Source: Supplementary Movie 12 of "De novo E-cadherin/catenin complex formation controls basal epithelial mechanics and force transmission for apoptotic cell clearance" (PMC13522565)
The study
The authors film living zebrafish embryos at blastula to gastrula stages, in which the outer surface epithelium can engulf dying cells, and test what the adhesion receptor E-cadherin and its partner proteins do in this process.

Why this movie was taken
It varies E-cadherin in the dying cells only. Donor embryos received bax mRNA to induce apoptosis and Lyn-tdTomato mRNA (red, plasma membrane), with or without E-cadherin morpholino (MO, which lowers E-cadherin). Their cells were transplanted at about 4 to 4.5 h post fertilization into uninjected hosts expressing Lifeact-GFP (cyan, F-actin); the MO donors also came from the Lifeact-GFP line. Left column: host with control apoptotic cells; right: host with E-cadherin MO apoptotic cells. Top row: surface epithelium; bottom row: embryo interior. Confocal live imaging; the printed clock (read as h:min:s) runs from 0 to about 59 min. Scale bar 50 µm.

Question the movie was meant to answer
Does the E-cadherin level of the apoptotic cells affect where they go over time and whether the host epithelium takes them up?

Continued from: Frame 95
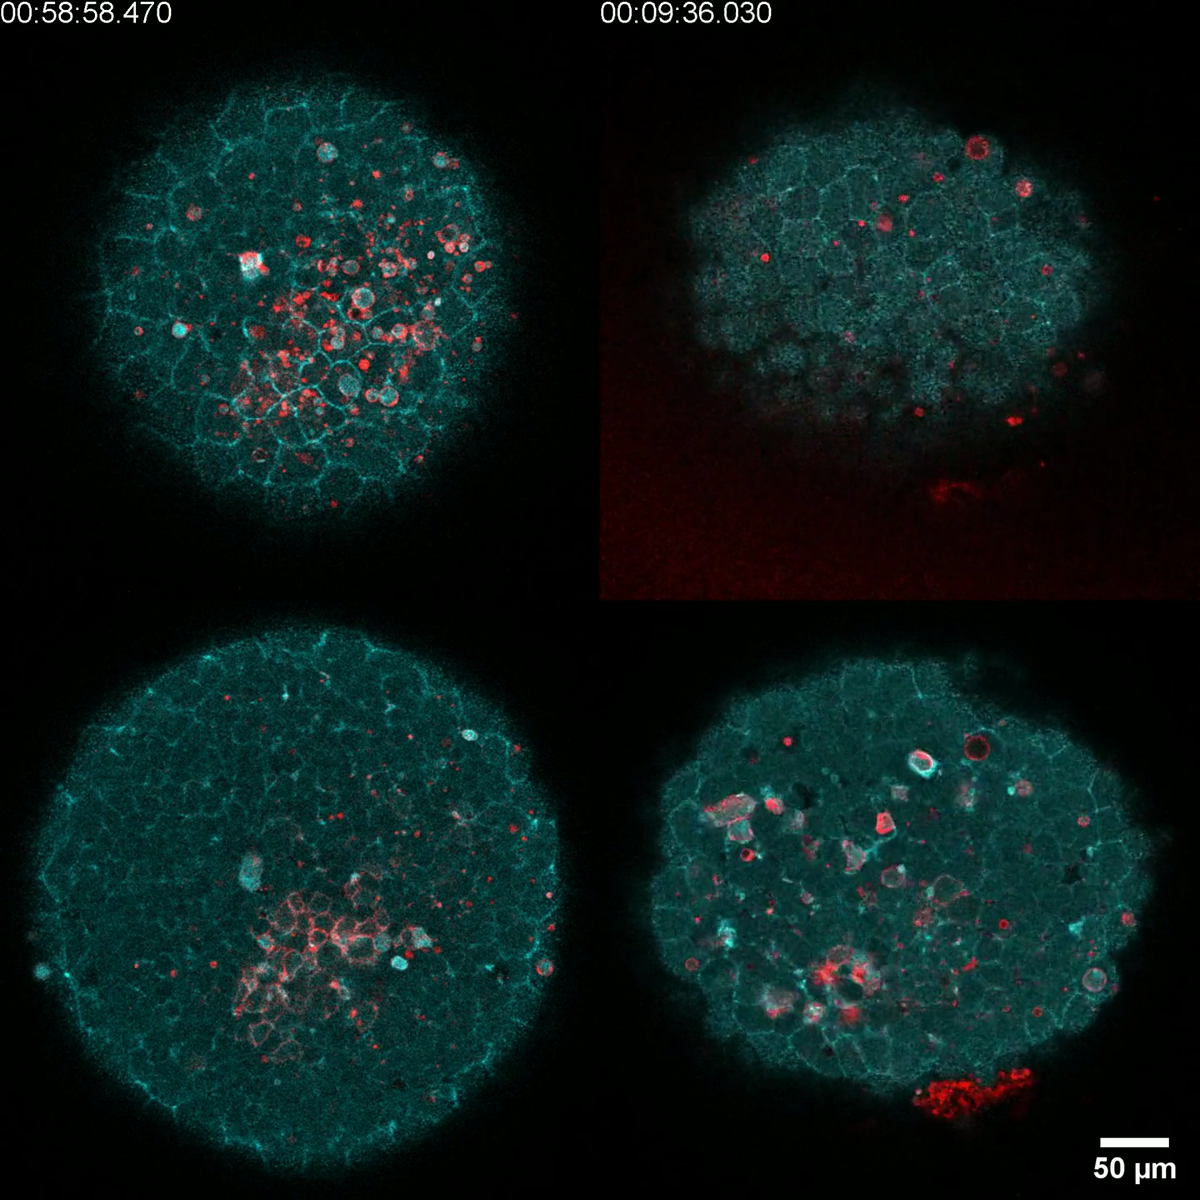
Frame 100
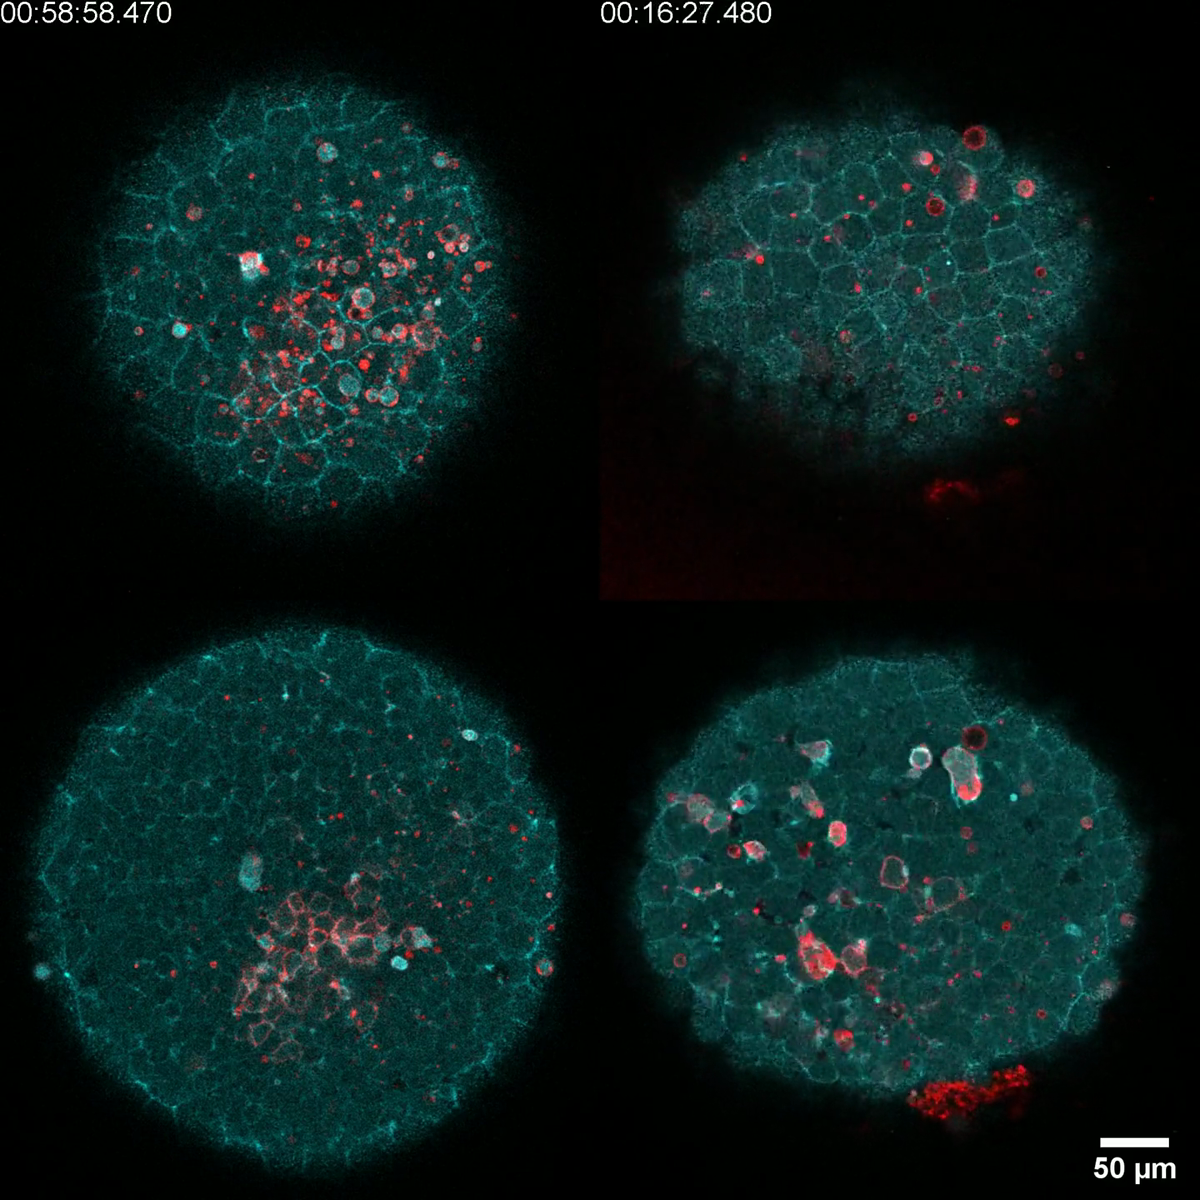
Inside the host, the E-cadherin MO donor cells keep remodelling, and some are now reaching the epithelial level. One near the rounded edge cell grows from an angular profile into a long, polarised body with a Lifeact rim and Lyn-tdTomato concentrated at one end. This suggests bleb-based movement by a weakly adherent donor not yet fragmented, though the cell may partly be rising into the section. Another donor rounds into a small, Lifeact-rimmed body. The lower clump draws together over its unlabelled area, so it is not simply dispersing.

A small, ringed corpse leaves the interior view at about 13 to 14 minutes and appears at the same lateral position at the surface by 15. The rounded donor and part of the elongated one also gain surface profiles, so both probably span the two depths for now. Bodies at the surface roughly double from 10 to 16 minutes, to about 50, which is still only about half the control's number at the same clock time. Epithelial borders sharpen over the same interval, so a deeper section could account for much of this rise, and no corpse is clearly enclosed. E-cadherin loss may therefore reduce transfer without abolishing it. The control is held at its end.

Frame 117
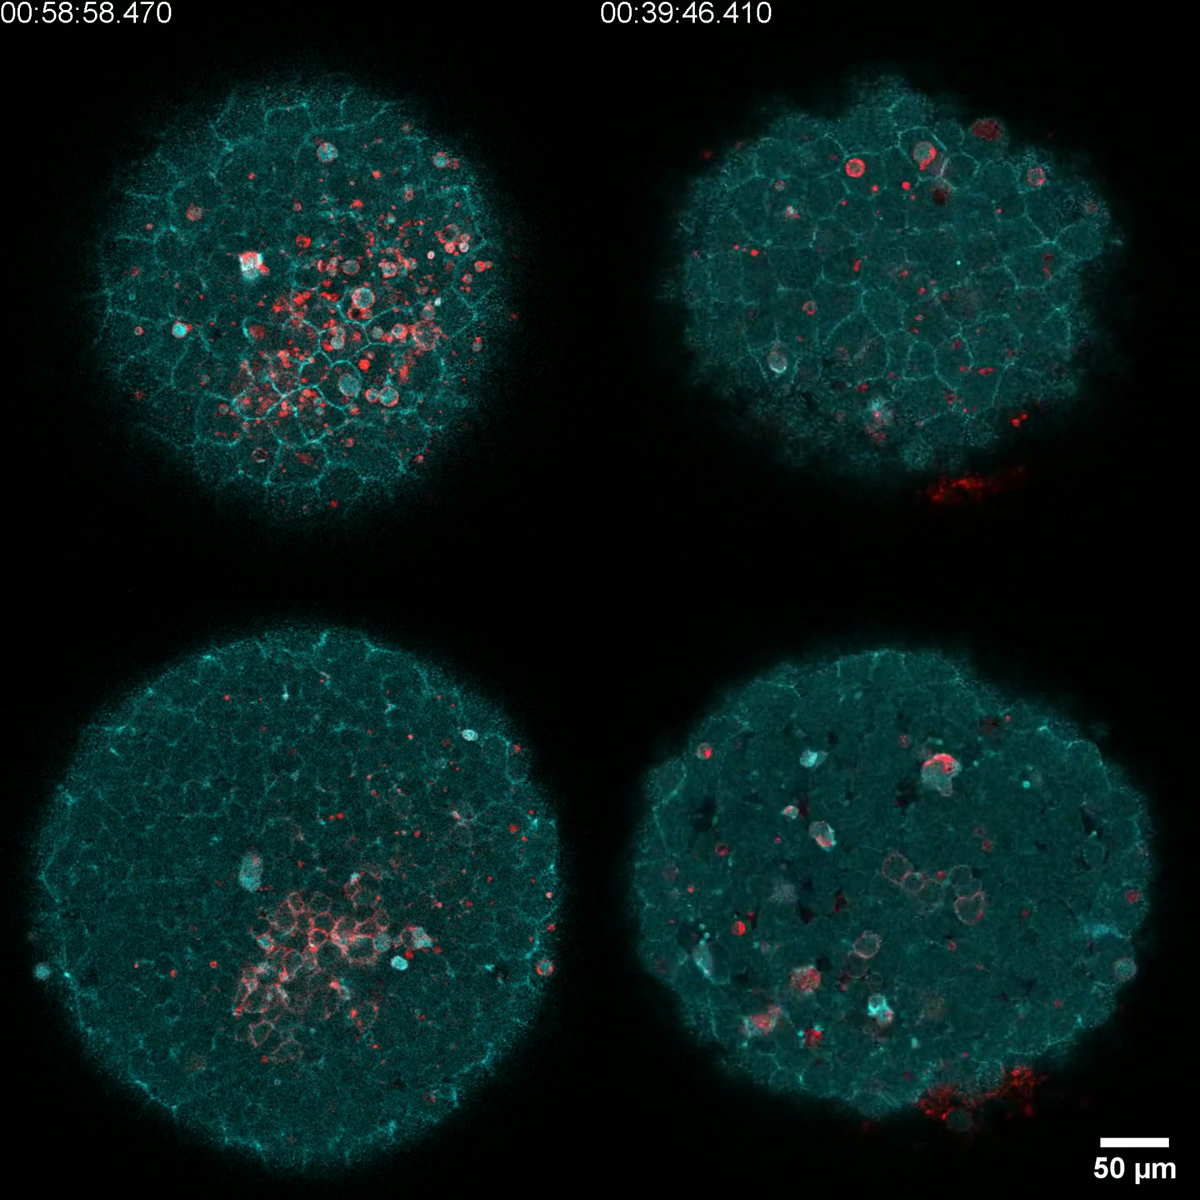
The E-cadherin MO donors stay motile, and the surface epithelium stops gaining them: bodies at its level level off near 50, although a few notable corpses do arrive. The rounded, Lifeact-rimmed donor leaves the interior view by about 20 minutes, while its counterpart at the same lateral position enlarges at the surface and persists to 40 minutes. It lies within the outline of one epithelial cell throughout, and its Lyn-tdTomato gathers into a crescent on one side. A second, ringed corpse arrives nearby at about 21 to 23 minutes and also holds its place within an outlined epithelial cell. Both are probably captured, but a corpse pressed against the underside would look similar, and the donors' own Lifeact still prevents identification of host cups.

The elongated donor touches the epithelial level only intermittently and remains in the interior, becoming compact as its Lyn-tdTomato-rich pole swings to the opposite side, probably through repeated blebbing. The lower clump breaks apart, and unlabelled spaces open among deep cells, probably interstitial fluid. Interior donors become fewer without a matching rise at the surface; some probably moved out of plane, and fading adds to the loss, since the donor mass outside the embryo dims too. Several outlined donors remain unfragmented. Reduced delivery is therefore likely, but uptake after contact remains untested here.

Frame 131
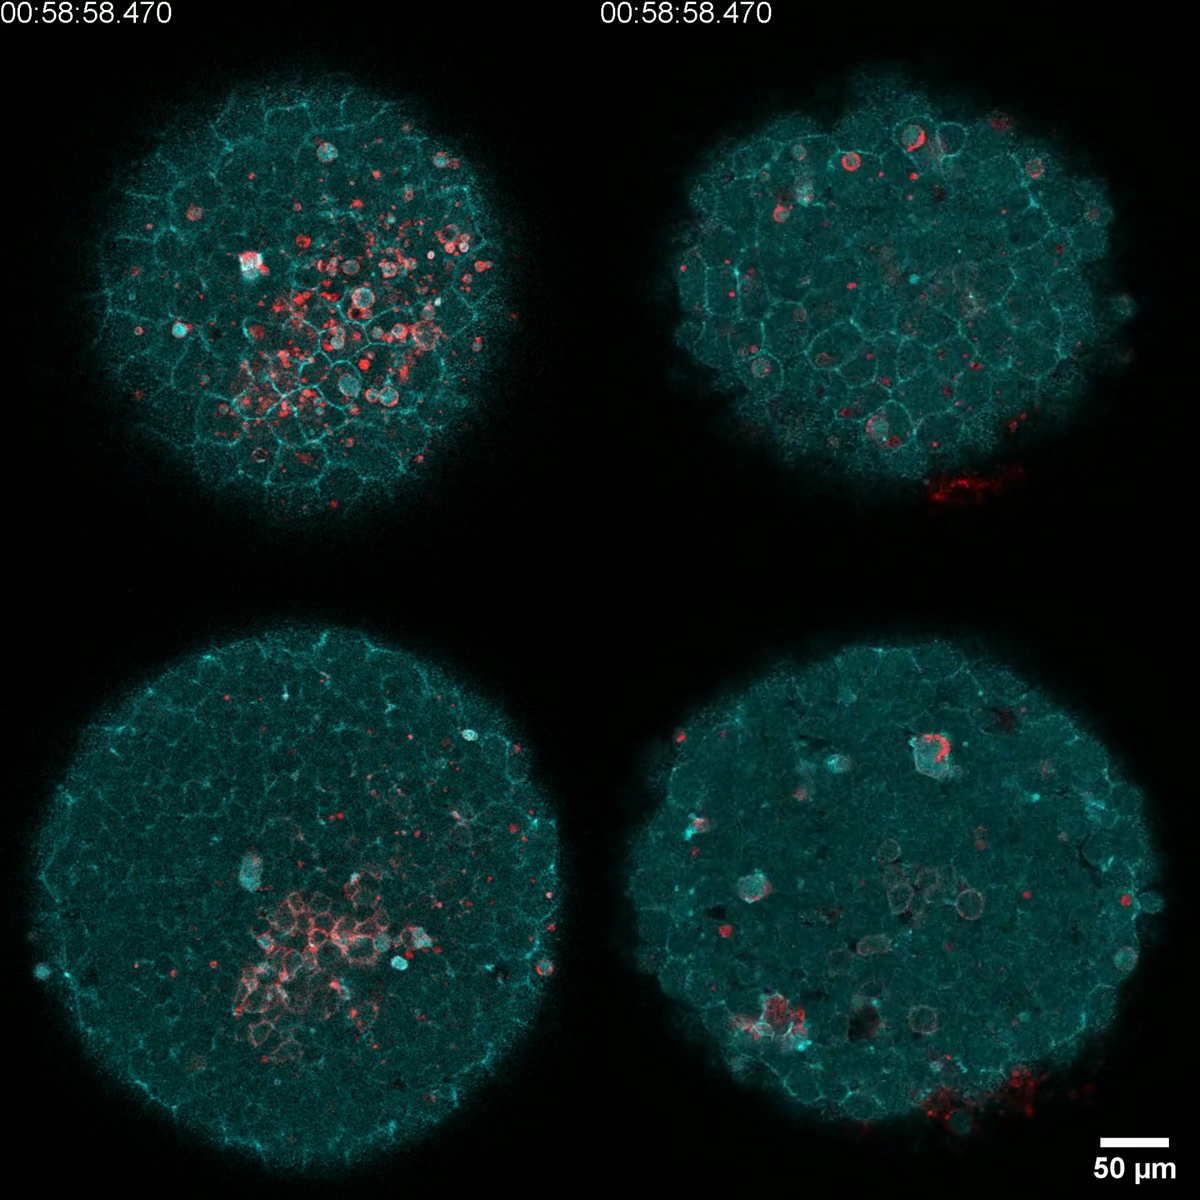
The E-cadherin MO donor cells keep changing shape inside the host, while the surface epithelium gains almost no further corpses, so at a matched 59 minutes it holds about a third as many bodies as the control. The ringed corpse has kept its place among its neighbours for over 30 minutes, and the larger rounded one beside it also persists within its outlined epithelial cell, so MO corpses that reach the epithelium can be retained. A few more bodies appear at this level, one within or beneath a clearly outlined epithelial cell, but no enclosure is resolved.

The large polarised donor keeps shifting its Lyn-tdTomato-rich cap and sends out short-lived protrusions, probably blebs. The lower-left fragments gather again, so their breakup was not permanent. Many unlabelled spaces close, probably as deep cells rearrange and fluid redistributes.

Corpse E-cadherin therefore probably promotes delivery to, or contact with, the epithelium. The missing corpses are not simply waiting in the interior section, which has lost about two thirds of its donor-labelled area, so some lie at other depths or have faded from view. With one host each and unequal starting grafts, the movie cannot separate delivery from engulfment.

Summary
The zebrafish enveloping layer acts as a non-professional phagocyte. In earlier work, its cells recognised phosphatidylserine on dying neighbours and extended actin-driven cups. Here, E-cadherin was lowered only in the dying donor cells.

At time zero, control donors form a cohesive interior cluster with scattered corpses, and many particles already lie at the surface. A cell-sized, Lifeact-filled corpse passes from the interior to the surface at about 7 to 10 minutes and holds its place to 59 minutes; two more large bodies make the same passage later. Surface bodies rise from about 70 to 120 by 23 minutes and more by 59, but after 10 minutes the gain is mostly small fragments, which crowd several epithelial cells. The interior cluster fades but persists.

E-cadherin MO donors begin as singles and small clumps. They change shape and shift position in the interior, probably through blebbing and weak cohesion. Bodies at the surface increase to about 50 by 16 minutes as epithelial borders come into view, then level off. A rounded donor rises at about 15 to 20 minutes and a ringed corpse arrives beside it at about 21 to 23; both remain within epithelial outlines to 59 minutes. Phagosome closure is never resolved.

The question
Partly. At 16 minutes the MO host's epithelial level holds about half as many bodies as the control's, and at 59 minutes about a third, because the control keeps gaining while the MO host levels off. The control graft was larger, by about 1.6 times in starting interior donor area, which is less than the final difference at the surface. Corpse E-cadherin therefore probably promotes arrival at, or attachment to, the epithelium, although some MO corpses still arrive and stay.

The movie does not show whether uptake after contact also needs E-cadherin. No closed cup is resolved, and donor Lifeact can hide host actin around corpses, probably in both embryos. Interior donor signal falls in both hosts, by about half to two thirds, so interior loss alone does not measure transfer: changing depth and fading contribute. One host per condition and unequal starting grafts also limit the comparison. Corpse counts per graft, through the full depth of several embryos, would be needed.

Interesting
First, many control donors keep polygonal contacts for 59 minutes despite bax. They may be dying asynchronously, or adhesion may outlast early apoptosis. The contacts are clear, but their cause is not. A caspase reporter with Annexin V and tagged E-cadherin would distinguish these.

Second, a large MO donor repeatedly repositions its Lyn-tdTomato-rich cap, from about 16 minutes to the end. The cap may be folded membrane at the rear of a blebbing cell, or ingested debris. I am fairly confident of the polarity but unsure of the mechanism. Fast volumetric imaging with myosin or ROCK inhibition, and MO donors without bax, would test whether this is motility and whether it requires apoptosis.

Third, Lifeact-rich bodies lie inside the control host from time zero, and the clustered control donors contain about as much Lifeact as host cells. The simplest reading is that these donors also carry Lifeact and that the bright bodies are contracting, dying donors. Corpses wrapped by host deep cells remain possible. My confidence is moderate. Donors without Lifeact, or mosaic Lifeact confined to the epithelium, would show whose actin surrounds each corpse.

